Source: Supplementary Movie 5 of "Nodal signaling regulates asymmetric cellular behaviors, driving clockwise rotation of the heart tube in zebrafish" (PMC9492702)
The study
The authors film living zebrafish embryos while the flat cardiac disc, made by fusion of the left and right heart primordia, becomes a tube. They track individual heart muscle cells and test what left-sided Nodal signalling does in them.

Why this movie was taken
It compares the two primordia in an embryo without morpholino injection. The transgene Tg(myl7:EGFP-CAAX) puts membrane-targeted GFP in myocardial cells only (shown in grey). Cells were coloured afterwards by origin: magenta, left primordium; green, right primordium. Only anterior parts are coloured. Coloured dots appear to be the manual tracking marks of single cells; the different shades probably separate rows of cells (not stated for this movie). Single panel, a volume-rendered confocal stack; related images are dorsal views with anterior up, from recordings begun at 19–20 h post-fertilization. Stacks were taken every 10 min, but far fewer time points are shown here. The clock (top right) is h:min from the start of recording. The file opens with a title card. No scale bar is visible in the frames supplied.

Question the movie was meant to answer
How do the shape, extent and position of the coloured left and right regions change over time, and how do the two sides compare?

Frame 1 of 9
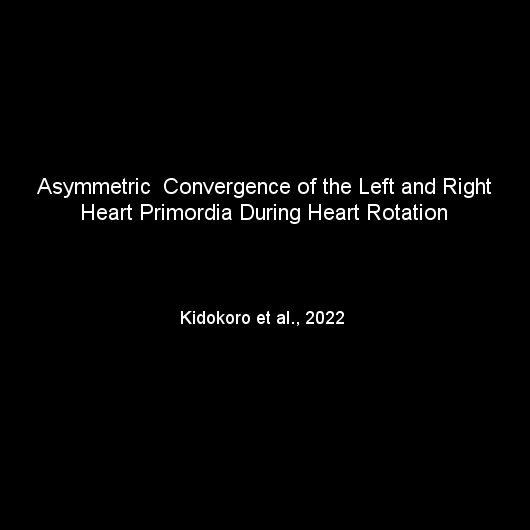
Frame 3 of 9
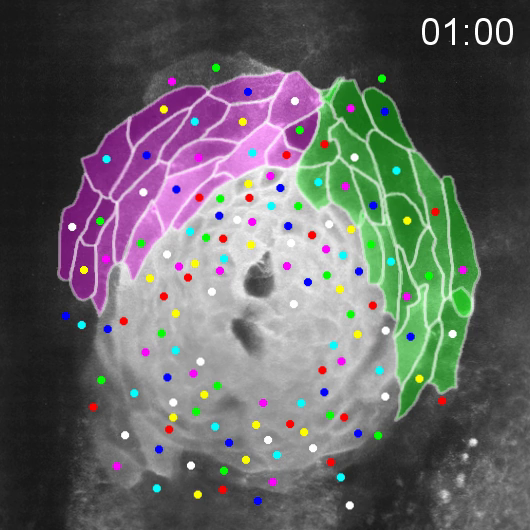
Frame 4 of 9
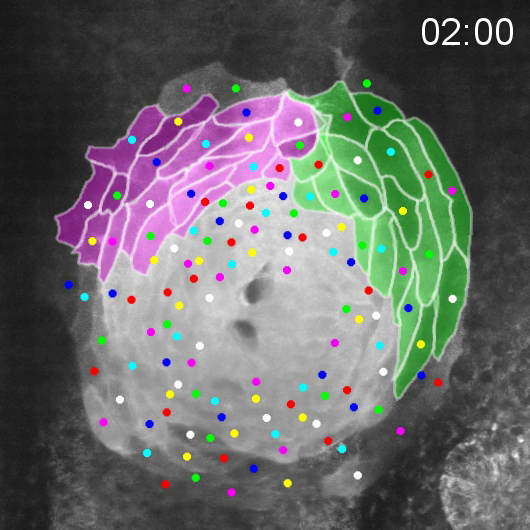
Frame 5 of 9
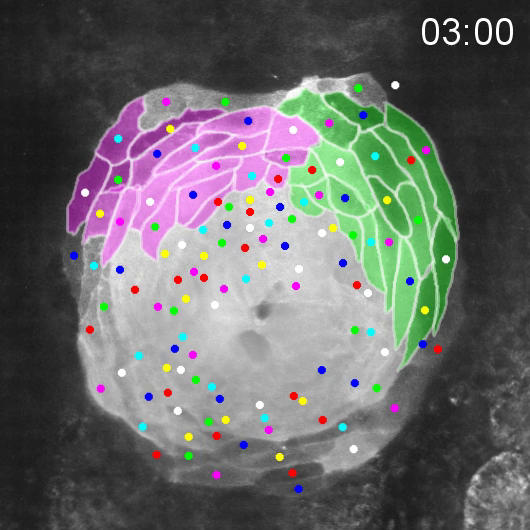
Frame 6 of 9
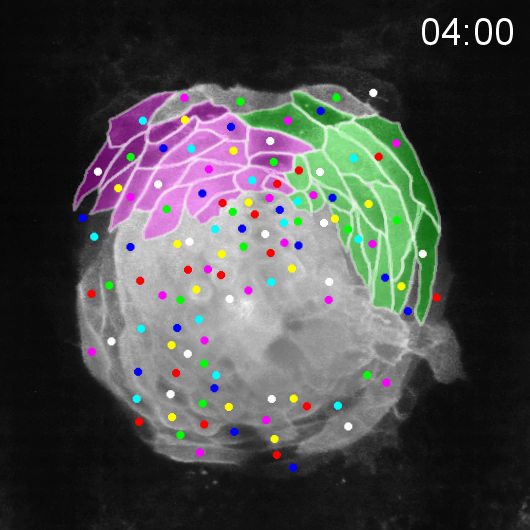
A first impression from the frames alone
Right rim row slips forward past its inner neighbours. Seen: one long peripheral cell travels clearly farther than the inner cells beside it. It starts behind an inner neighbour and is ahead of it by 3:00, while trailing cells are drawn into long tapers. Inference: the tissue may deform by sliding between concentric rows, which implies weak or fast-remodelled adhesion between rows, as well as by mixing within them. Whether the rim migrates actively or the inner rows are held back is unknown.

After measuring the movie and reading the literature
One rim cell draws level with its neighbour
In one fish embryo, one of four tracked heart muscle cells at the right edge extends forward along its inner neighbour until the two are level, but it does not pass it along the rim and the other three edge cells do not do the same.

What cannot be tested comes first: the movie is a 2D rendering, so depth, adhesion, force and active crawling are all out of reach.

As the flat zebrafish heart disc narrows into a tube, its muscle cells travel round the rim toward the anterior seam. The first reader saw a right rim cell pass an inner neighbour and proposed that concentric rows slide.

The cell movement is there. From 1:00 to 3:00 the magenta-dotted rim cell advances about 34 degrees and its red-dotted neighbour about 16. The same embryo at 10 min steps shows the gap closing gradually, so no label was swapped.

'Overtakes' is wrong. Along the rim the dot goes from 63 px behind to level, then stays level or slightly behind. About half of that is the mark moving inside its own outline; the cell centroid gains about 31 px. Starting at 1:00 also enlarges it: the lag was 37 px at 0:00, and the inner cell ran ahead first.

'Row' is wrong too. One of four outer cells does this; of nine outer-inner pairs, only the two containing it gain much, and the rear red cell falls back. Two other embryos show small early shifts with no crossing, from few pairs. One later shift in the uninjected embryo goes the reader's way (+17.8 px, 3 crossings in 9 pairs) but comes when the tube is extending and a fixed centre is unreliable.

The outlines show what happens. The two cells already lay side by side at 1:00, and their shared border does not grow (116 to 102 px). The rear tips stay level. The front of the rim cell extends, closing a 41 px gap to the next outer cell and covering the neighbour's free edge. That contact is short and is not kept to 5:00 in my outlines.

This resembles the intercalation in Fig. 3, where separated cells come into contact, and the paper places most rearrangement in the first three hours. Against it, right peripheral arrays show almost no mean change in overlap (Fig. 5d, Supp. Fig. 4b), and the authors call right-side neighbour changes modest. A dim rim cell becoming visible at its front, or tilt, could also produce part of this; the Methods warn of both weak peripheral GFP and oblique planes.

I favour local rearrangement of one cell, at 0.6. The paper draws these cells (Fig. 5a) without describing the pair. Weak adhesion between rows is not supported. Interest is low.

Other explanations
(1) Projection, tilt or late detection of a dim rim: the authors warn that 2D lengths on oblique planes are inaccurate and that peripheral GFP is often too weak early. A newly bright front of rimM would look like a front-tip advance with level rear tips and a shifting dot, as measured. Against: the dot closes gradually over 2 h. Cannot be excluded; about 0.2.
(2) Manual-mark drift: about half of the dot gain (39 px shift within the outline), but centroids still close about 31 px; about 0.12 as main cause.
(3) Concentric row-on-row shear with weak adhesion between rows: against, 3 of 4 outer cells do not gain on inner cells, and the rear red one falls back (-8.4 deg; about -40 px near 2:30). Early right rim-minus-inner shift in other embryos: median +3.8 px (3 pairs, Movie 1) and +5.8 px (10 pairs, Movie 7), no behind-to-ahead crossings; Movie 7 later -2.6 px (16 pairs). FOR it: Movie 1 later gives +17.8 px with 3 crossings in 9 non-independent pairs, at a stage when the extending tube makes a fixed centre unreliable. About 0.08.
(4) Active rim migration or held-back inner cells: untestable here. The inner cell ran ahead in the first hour, so neither simple version fits the whole period.

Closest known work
PMC9492702 (opened; the source, nearest): same behaviour class, intercalation of peripheral heart muscle cells, in the same embryo; left as new is only that one right rim cell does it visibly. PMC12539208 (opened by passages): actin protrusions of single heart cells that stay connected, and Nodal/FGF control of speed; no rim-against-inner sliding in those passages. PMC3554567 (opened by passages): left-right speed differences and distinct paths of posterior cells; no row shear in those passages. PMC5986786 (abstract only): neighbour exchange in later chamber remodelling. PMC10560569 (abstract only): Wnt9 in cone and tube assembly.

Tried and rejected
Row-level shear: rejected for this embryo (1 of 4 outer cells; 7 of 9 pairs at or near zero or negative). Frame drift: both cells share each frame, and the result held across several centres. Label swap between hourly frames: rejected by 10 min tracking; an earlier automatic track lost rimM at 100 min and was redone with a wider gate. My own first reading, that the two cells went from end-to-end to stacked, was dropped: their overlap was already present at 1:00. Limits: tracking in Movies 1 and 7 is fragmentary (156 of 502 and 117 of 424 tracks reach 19 frames); some watershed outlines of inner cells merge, though rimM and R look clean; left-side cells were not matched in the main movie.

